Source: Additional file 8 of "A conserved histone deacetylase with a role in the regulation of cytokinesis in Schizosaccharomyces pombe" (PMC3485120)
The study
The authors ask whether Hos2p, the Schizosaccharomyces pombe counterpart of human HDAC3, has any part in cell division. They compare wild-type cells with cells lacking the hos2 gene (hos2∆), with and without a low dose of Latrunculin A (LatA), a drug that depolymerises actin, used far below the dose needed to remove the actin cytoskeleton completely.

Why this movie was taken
It is one of four matching movies (wild type or hos2∆, each in LatA or in DMSO, the solvent control). This one shows hos2∆ in 0.5 µM LatA. Cells express Rlc1-GFP (green), a marker of the actomyosin ring used in cell division. Live cells were imaged by spinning disk confocal microscopy with a 100x objective while YES medium containing the drug was perfused through a microfluidic chamber. Single panel. Images were taken every 30 s, so the 59 frames would cover about 29 min if none were skipped. No clock or scale bar is seen in the two frames checked; whether frames are projections is not stated.

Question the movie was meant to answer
How does the Rlc1-GFP ring behave over time in a hos2∆ cell exposed to low-dose LatA?

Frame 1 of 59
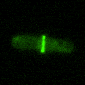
This hos2∆ fission yeast cell has already built an actomyosin ring at its middle and now has to keep it intact and close it. Rlc1-GFP marks the regulatory light chain of myosin II, so it reports the ring's motors, not its actin. In fission yeast generally, cortical nodes carrying myosin and the formin Cdc12p are drawn together by actin filaments into a ring. The ring matures, then constricts as the septum grows inward behind it. Its filaments turn over constantly, so it needs a steady supply of actin monomer. LatA sequesters monomers, and a low dose should strain this supply without abolishing it. The experiment asks whether a cell lacking the deacetylase Hos2p can keep its ring together under that strain.

Here the ring, viewed edge-on, forms a narrow, unbroken band spanning the cell width about midway between the tips, with no stray nodes or cables beside it. The part in view therefore looks assembled and compact, and constriction has not visibly begun. In the matching hos2∆ cell without LatA, a full-width ring shows as two edge spots with weak signal between them, so these are probably thin optical sections, and this bright bar is probably an arc near the ring's top or bottom. Myosin is somewhat denser at one edge, which could be uneven loading or a slight tilt. The weak haze in both cell halves is probably mostly unincorporated cytoplasmic Rlc1-GFP plus autofluorescence. How long LatA has been acting is not stated.

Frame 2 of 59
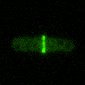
The ring keeps its full diameter over this nominal 30 s step, so the hos2∆ cell still has not begun to constrict it, but Rlc1-GFP is now spread less evenly along it. Myosin sits in denser stretches at both cell edges and a smaller one between them, joined by thinner but still continuous signal, where the previous frame showed a more uniform band.

One possible reading is that myosin is bunching: where actin filaments become too sparse or poorly crosslinked to spread tension, motors can pull themselves into clumps, which low-dose LatA would favour. The evidence is weak, though. The whole cell has also swivelled slightly, carrying the ring with it, and a change in tilt or focus could by itself emphasise the edges, where an edge-on ring runs along the line of sight. Clumps that persist or grow would support real reorganisation; there is no break or detached myosin so far.

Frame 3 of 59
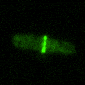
The ring holds its full diameter and stays continuous, so the hos2∆ cell has still not begun to constrict it, but the uneven myosin loading has lasted into a second frame. Rlc1-GFP keeps a compact knob at one cell edge, set off by a thinner neck. The dense stretch at the opposite edge now reaches further along the ring toward the middle spot.

That persistence, through another change in cell orientation, modestly favours real bunching of myosin over a passing effect of tilt. Growth of the larger clump is less certain, because the cytoplasmic haze has brightened too, which suggests a shift in focus. The thin neck may be where the actin scaffold is weakest, but actin itself is unlabelled.

The cell has swung back about 7 degrees, slightly past its first orientation, probably rocked by the perfusion flow. The ring has turned with it and stays roughly perpendicular to the long axis. It therefore still seems firmly anchored to the cortex, with no sign of sliding or detachment.

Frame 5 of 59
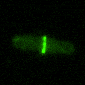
The hos2∆ cell keeps its ring intact and at full diameter through another nominal minute, so it is still holding the ring rather than constricting it. Myosin is redistributing, or appearing to, without concentrating further. The Rlc1-GFP knob at one cell edge has lost its compact outline, and the neck beside it, still narrow midway through the interval, has partly filled in. Signal between the middle spot and the opposite edge is now more continuous, while that edge remains the densest part.

This weakens the bunching reading I favoured in the last note: motors collapsing irreversibly into clumps should leave widening gaps, and none has opened. Local myosin density more likely fluctuates as motors exchange and shift along actin, with small changes in tilt or focus adding to the effect. The lasting bias toward one edge could be real uneven loading. If LatA is thinning the ring's actin, the scaffold can apparently still hold the motors in one continuous band.

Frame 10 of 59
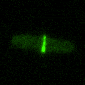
The hos2∆ cell still spans its width with an unconstricted ring, but over this nominal 2.5 min myosin becomes markedly lopsided along it, mainly because one side thins. Rlc1-GFP falls by about a quarter at that cell edge, leaving a narrow strand that ends in a small knob. The dense stretch at the opposite edge thickens by only about a tenth.

This trend builds over several frames while the cell barely turns, so my frame 5 note dismissed bunching too soon. The ring's total signal falls no faster than the cytoplasm's, as expected if some motors slide along actin toward the dense side, but loss from the thin side without replacement is also possible, because the dense side is near the top of the brightness scale. Bleaching alone would not dim one side and thicken the other, though slow tilt or focus drift could still contribute.

If LatA is starving filament turnover, probably too few crosslinked filaments remain on the thin side to balance myosin's pull. That strand is the likeliest place for a break, but it remains continuous.

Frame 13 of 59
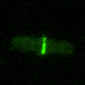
The thin side of the ring in this hos2∆ cell is breaking up into beads, although it loses little of its myosin. Over this nominal 1.5 min, the Rlc1-GFP strand there first separates into small beads and then blurs into a weak patch at the cell edge. Its signal falls only about a twentieth, no more than the cytoplasm dims, so the motors are mainly being rearranged. The patch stays joined to the rest by weak signal that thins without opening into a gap. Meanwhile the middle stretch becomes a distinct mass. A notch appears between it and the dense edge, then partly refills, so that junction is fluctuating rather than breaking.

Beading is what motors would probably do where actin is too sparse to share their tension, pulling themselves into local foci. Low-dose LatA could cause this, but actin is unseen. The outline of the cell has not changed, so a focus shift is not needed to explain it. The ring still spans the cell, and constriction is not evident.

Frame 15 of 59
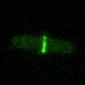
The hos2∆ cell is still holding its ring at full width, and the myosin on the thin side stays there and tightens. Over this nominal minute, the faint Rlc1-GFP patch at that cell edge becomes a small, distinct spot, joined to the rest by a narrow, dim strand that continues to thin slightly.

The two larger masses move apart at first, with a notch between them deepening midway, then merge again. Connections within the heavily loaded part therefore still re-form within about 30 s, probably through motor exchange and actin turnover. The thin strand shows no such refilling, so the ring's weak point is not being repaired as its stronger part is. The spot's fixed place at the cell edge suggests cortical anchoring, though a ring seen edge-on also looks denser there.

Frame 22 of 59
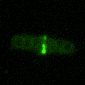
The ring of this hos2∆ cell now seems to be failing at its weak point: myosin opens a gap on one side instead of the ring closing evenly. Over this nominal 3.5 min, the strand linking the small edge spot to the main mass loses more than half of its Rlc1-GFP without refilling, leaving only weak signal. Most of the widening comes from the main mass, whose inner end withdraws toward the dense edge, where Rlc1-GFP forms a thick knob joined by a neck to a smaller clump.

The edge spot flickers and ends dimmer but stays put, and the ring's span has not shrunk, so this is not constriction. The cell looks about a tenth wider from frame 20, as if the plane had moved toward its middle, and that could exaggerate the gap. The strand had already lost over a third of its signal before that, so thinning probably began in the ring itself. Motors contracting locally, or leaving, where LatA limits actin renewal would fit; what losing Hos2p adds cannot be judged here. Sparse actin or an out-of-focus arc could still bridge the gap.

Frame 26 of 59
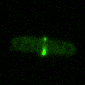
The main myosin mass in this hos2∆ cell keeps shrinking toward one side instead of reconnecting across the gap. Over this nominal 2 min its knob and smaller clump merge into one rod, which bends briefly and then shortens into a teardrop at the cell edge. Its inner end retreats at nearly every step while the edge-to-edge span and the cell's outline stay the same, so a focus shift is not an obvious cause.

The mass loses about an eighth of its Rlc1-GFP as it shortens, while the cytoplasm stays steady. Motors at its inner end are therefore not clearly being packed into the clump; some probably leave as actin there thins, although the brightest part is too near the top of the scale to rule out local packing by contraction. Either way, this is not a ring closing.

The opposite edge spot does not move and becomes sharper and brighter, so its dimming at frame 22 was not lasting loss. It probably remains held by cortical anchors. Faint Rlc1-GFP trails from the clump into the gap, perhaps motors left on sparse actin or an out-of-focus arc, so complete severing remains unproven.

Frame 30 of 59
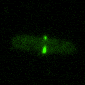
The shrinkage of the myosin clump in this hos2∆ cell pauses and then resumes, and the ring neither reconnects nor constricts. Over this nominal 2 min, the Rlc1-GFP teardrop first shortens, then becomes a slimmer rod whose dense inner end reaches back a little toward the gap and holds for about a minute. By the last frame it is shorter again. Overall the mass loses about a seventh of its signal while the cytoplasm dims less, and the faint trail ahead of it shrinks too. Motors along residual actin have therefore probably detached or left focus at least as much as they have been gathered in.

The edge spot persists and is slightly brighter. Both masses shift together with the cell, which suggests they remain cortically anchored. The pause could mean that actin renewal briefly keeps up with loss, but such a short hold may be fluctuation. Faint signal beneath the spot comes and goes midway without building a bridge, so no repair is evident; unlabelled actin could still span the gap.

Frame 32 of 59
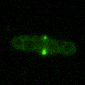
The myosin clump in this hos2∆ cell continues to shrink against the cell edge. Over this nominal minute, the Rlc1-GFP rod shortens at both steps into a rounded mass with only a faint stub facing the gap. It loses about a fifth of its signal without getting brighter at its core, so the inner motors have more probably left the actin, or the plane of view, than been gathered into the clump.

Focus probably contributes. The cell outline sharpens and widens slightly, and the edge-to-edge span grows by nearly a tenth, suggesting a plane nearer the cell's widest part. A full-width ring cut there looks like two edge spots, as the matching hos2∆ cell without LatA shows. The strong inequality between these spots and the gradual, one-sided opening of the gap still favour breakage, without proving it.

The opposite spot dims a little but stays at the edge, probably cortically held. Neither constriction nor a rebuilt bridge is evident.

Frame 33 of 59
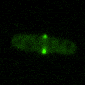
The hos2∆ cell makes no clear progress in this nominal 30 s step: its myosin stays in two unequal masses at opposite cell edges, neither reconnecting nor constricting. The large Rlc1-GFP clump still tapers toward the gap and is only slightly smaller, so its shrinkage slows. The opposite spot becomes broader and about a fifth brighter, a change no larger than its earlier flicker and so not evidence that it is recruiting motors.

The whole cell shifts a little and both masses move with it, keeping their spacing, which again fits cortical anchoring. A very faint haze extends from the clump into the gap, barely above the cytoplasm. It could be a few motors on residual actin or an out-of-focus arc of the ring, so it neither shows repair nor settles whether the ring is fully severed.

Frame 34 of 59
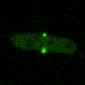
The hos2∆ cell still holds myosin at both ends of its division plane without constricting, but the two masses are now less unequal. Over this nominal 30 s step, the weaker Rlc1-GFP spot becomes rounder, tighter and brighter, while the large clump loses about a fifth of its signal. It still tapers slightly toward the gap, and only a very faint haze lies between them.

The spot could have gathered nearby motors and the clump lost some, but focus is at least as likely: the edge-to-edge span and the cell body both widen by about 3%, as if the plane had moved a little closer to the cell's middle. A rigid-walled cell would hardly widen measurably in 30 s.

This weakens my frame 32 argument from strong inequality, since part of that difference may depend on focus. A ring continuing above and below a single plane is therefore harder to exclude, although the earlier stepwise shrinkage of myosin from one side still favours breakage. The larger span gives no support for closure.

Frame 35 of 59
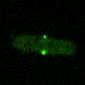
The larger myosin mass in this hos2∆ cell rounds up, while the division plane still neither closes nor reconnects. Over this nominal 30 s step, the Rlc1-GFP clump loses its taper toward the gap and becomes a compact ball at the cell edge. Its total signal hardly changes, so its motors may have drawn in a last short actin stub, or the faint taper may have left focus.

The opposite spot shrinks and dims again by about a fifth, so its brightening at frame 34 was flicker rather than lasting recruitment. The cell outline and the distance between the masses also shrink slightly, reversing the changes at frame 34. A small movement of the plane and back therefore fits both steps. The span remains at least as wide as the first ring, which means there is no constriction, and both masses probably remain cortically held. Only haze near the cytoplasmic level lies between them, so an out-of-focus arc is not excluded.

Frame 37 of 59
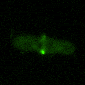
The weaker myosin spot in this hos2∆ cell loses its compact form while the larger clump persists, and this looks more like a brief change of plane than a change in the ring. In the first nominal 30 s, the Rlc1-GFP spot fades abruptly to a diffuse patch at the cell edge. In the next, that patch brightens slightly as a broad wedge reaching inward, with weak signal continuing toward the large clump, which becomes smaller and lopsided with a soft flank. The cell body also looks nearly a tenth narrower, and its tips draw in.

The spot's motors could be dispersing as LatA-weakened actin stops holding them together. Yet so fast a loss, with a narrower cell, better suits a plane that has left the cell's middle. The cell now looks about as wide as when the ring was a bright bar, but only faint signal crosses the plane. If the same side of the ring is in view, its arc really has lost most of its myosin; the opposite side could be in view instead.

The apparent span is shorter mainly because the spot has dimmed, so constriction is not evident, and the faint bridge is too diffuse to call repair.

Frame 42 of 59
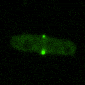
The hos2∆ cell is again holding two compact myosin masses at opposite edges of its division plane, and over this nominal 2.5 min it neither constricts nor visibly rebuilds a bridge. The weaker Rlc1-GFP spot returns within the first 30 s, sharpens over the next minute and then stays with only small flicker. The cell outline widens and becomes crisper at the same time, so the spot's collapse at frame 37 was probably a brief loss of focus, not LatA-driven dispersal.

The large clump stays round and much brighter than the spot, and once the spot is back their spacing is steady, so both are probably still anchored to the cortex. A broad, very faint band still crosses the plane between them. It could be out-of-focus ring or a few motors on residual actin. A full-width ring in the hos2∆ control without LatA looks much the same in section, so this view alone does not show breakage.

About 20 nominal minutes have now passed without constriction. Wild-type rings typically mature for about 10 min before constricting (PMC7661037), so onset here is probably delayed, although one cell does not establish this.

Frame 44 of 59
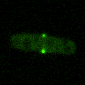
The hos2∆ cell stays stalled over this nominal minute: its two myosin masses remain at opposite edges of the division plane, and the ring neither constricts nor reconnects. The large Rlc1-GFP clump turns briefly angular, with a short point toward the gap, then rounds up again slightly smaller. Its motors may still be rearranging on a short stub of actin, but a change this small and brief is within the earlier flicker. The cell's width and length hold, so a focus shift is not evident.

The weaker spot persists and brightens slightly. The whole cell shifts a little and carries both masses with it at almost unchanged spacing, as expected if both are still held at the cortex. The faint signal across the plane, a little stronger just inside the clump, remains near the cytoplasmic level. It shows no repair and still cannot separate a broken ring from one continuing out of focus.

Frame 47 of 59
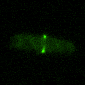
The hos2∆ cell stays stalled at first, then its large myosin mass stops being a compact ball: in the last nominal 30 s of this 1.5 min interval, Rlc1-GFP extends from it as a short tapering tail into the gap while its core dims. Thirty seconds is enough for motors to spread onto actin still attached to the clump, so some local scaffold may survive or be regrowing despite LatA. The tail stops well short of the opposite spot, with only faint signal beyond it, so reconnection is not shown. Similar tails come and go within a minute in the matching wild-type cell in LatA, so a tail does not by itself mark failure or repair.

The two masses also end a little under a tenth closer together. The cell body narrows by about the same fraction and its tips draw in, so a plane farther from the cell's widest part explains the shorter span without closure and may also reveal an arc of ring as the tail. Constriction would need the masses to approach while the cell outline holds.

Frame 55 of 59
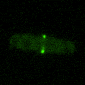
The hos2∆ cell remains stalled with its division plane open: over this nominal 4 min, its two myosin masses stay at opposite cell edges. Their spacing widens by a few percent instead of shrinking further, so the shorter span at frame 47 was not the start of sustained constriction.

The Rlc1-GFP tail on the larger clump also fails to grow into a bridge. It first ends in a small bead, with a thin, faint trace running on toward the opposite spot, then vanishes as the clump rounds up. It returns more weakly and ends as a faint patch just inside the clump. Its return in the same place suggests a lasting structure rather than random noise, perhaps a short actin stub that motors load and leave, or an arc of ring drifting in and out of focus. Any scaffold regrowth has therefore not led to repair.

The larger clump dims within the first minute and mostly stays dimmer while the spot holds, so the two come closer in brightness, though the clump still carries about half again as much signal. Their remaining inequality is only weak evidence for breakage.

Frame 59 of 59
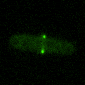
The hos2∆ cell ends the movie still undivided: over this last nominal 2 min its two myosin masses hold the same spacing at opposite cell edges, so the ring remains stalled without constriction or clear repair.

The Rlc1-GFP flare inside the larger mass persists in every frame, fading softly into a weak band toward the opposite spot. That makes it steadier than the motors loading and leaving a short stub that I suggested at frame 55. It could be myosin on surviving actin, or an arc of ring out of focus. The masses are now more alike, and in the matching movies intact full-width rings are sectioned as two edge spots, so breakage is less certain than I said at frame 22.

Still, a continuous band gave way to a gap as myosin was lost from one side, which fits actin too sparse to keep motors evenly spread. Progression is also poor by comparison: over the same number of frames the hos2∆ cell without LatA closed its ring, and the wild-type cell in LatA narrowed its ring by more than a quarter. These are single cells whose starting stages are not matched, so they suggest rather than prove that losing Hos2p worsens the effect of LatA.

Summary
A fission yeast cell divides using a cortical ring in which myosin II pulls on actin filaments that must be constantly renewed. LatA sequesters actin monomer and so should limit that renewal. This hos2∆ cell began with a continuous Rlc1-GFP band across its width. By about 6 min (frame 13), myosin had become lopsided, beading and thinning on one side. By about 10.5 min (frame 22) a gap had opened, and by 17 min (frame 35) the main mass had shrunk to a clump at one cell edge, leaving a weaker spot opposite. The clump lost signal as it shortened while the cytoplasm stayed steady, so motors probably left the visible ring at least as much as they were pulled together.

The weaker spot blurred briefly at 17.5 to 18 min (frames 36 and 37), probably through focus, then two compact masses returned. They stayed at the edges, becoming more alike as the larger one dimmed, until about 29 min (frame 59). Their spacing rose and fell with the apparent width of the cell, so neither constriction nor clear repair was seen. Times assume no skipped frames.

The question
The Rlc1-GFP ring starts continuous, loses myosin from one side, appears to break, and ends as two cortical masses without constricting. The movie answers partly. Frames 1, 13, 22 and 26 show the band thinning and opening; frames 32 to 59 show failure to close. Whether the ring is truly severed is unresolved: actin is unlabelled, and the matching movies show full-width rings that later constrict as two edge spots, so these are probably thin sections. The cell also looked about a tenth wider from frame 20, and wider again from frame 32, so the plane probably moved toward its middle. Focus alone is a poor explanation, because thinning began before that change and the clump shrank from frame 22 to 26 with no change in outline. Over the same number of frames, the hos2∆ cell without LatA closed its ring and the wild-type cell in LatA narrowed its ring by more than a quarter. That points to a combined effect of LatA and loss of Hos2p, but these are single cells at unmatched stages.

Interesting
First, myosin was lost from one side rather than clumping evenly around the ring. Failure may begin at a local weak point in actin or crosslinking. In isolated rings of a related yeast without turnover, myosin-poor regions expand and myosin gathers into aggregates (PMC9618044), but here the clump did not clearly gain what the gap lost. I am moderately confident in the asymmetry, less in its cause. Fast z-stacks with an actin marker and a crosslinker such as α-actinin (Ain1p) would test whether actin thins first.

Second, no rebuilding was seen. In other work, cells in low-dose LatA stay competent for cytokinesis and continuously repair or re-establish the ring (PMC3275627). This cell may lack that repair, or the movie may be too short to catch it. Confidence is low. Longer z-stack movies of many hos2∆ and wild-type cells, with LatA washout, would test it.

Third, both masses stayed at opposite edges and moved with the cell. Cortical anchoring may outlast loss of continuous myosin, though two fixed spots are also what a sectioned intact ring looks like. Confidence is low to moderate. Imaging Mid1p or Cdc15p with Rlc1p in three dimensions, and measuring whole-ring intensity, would distinguish these.

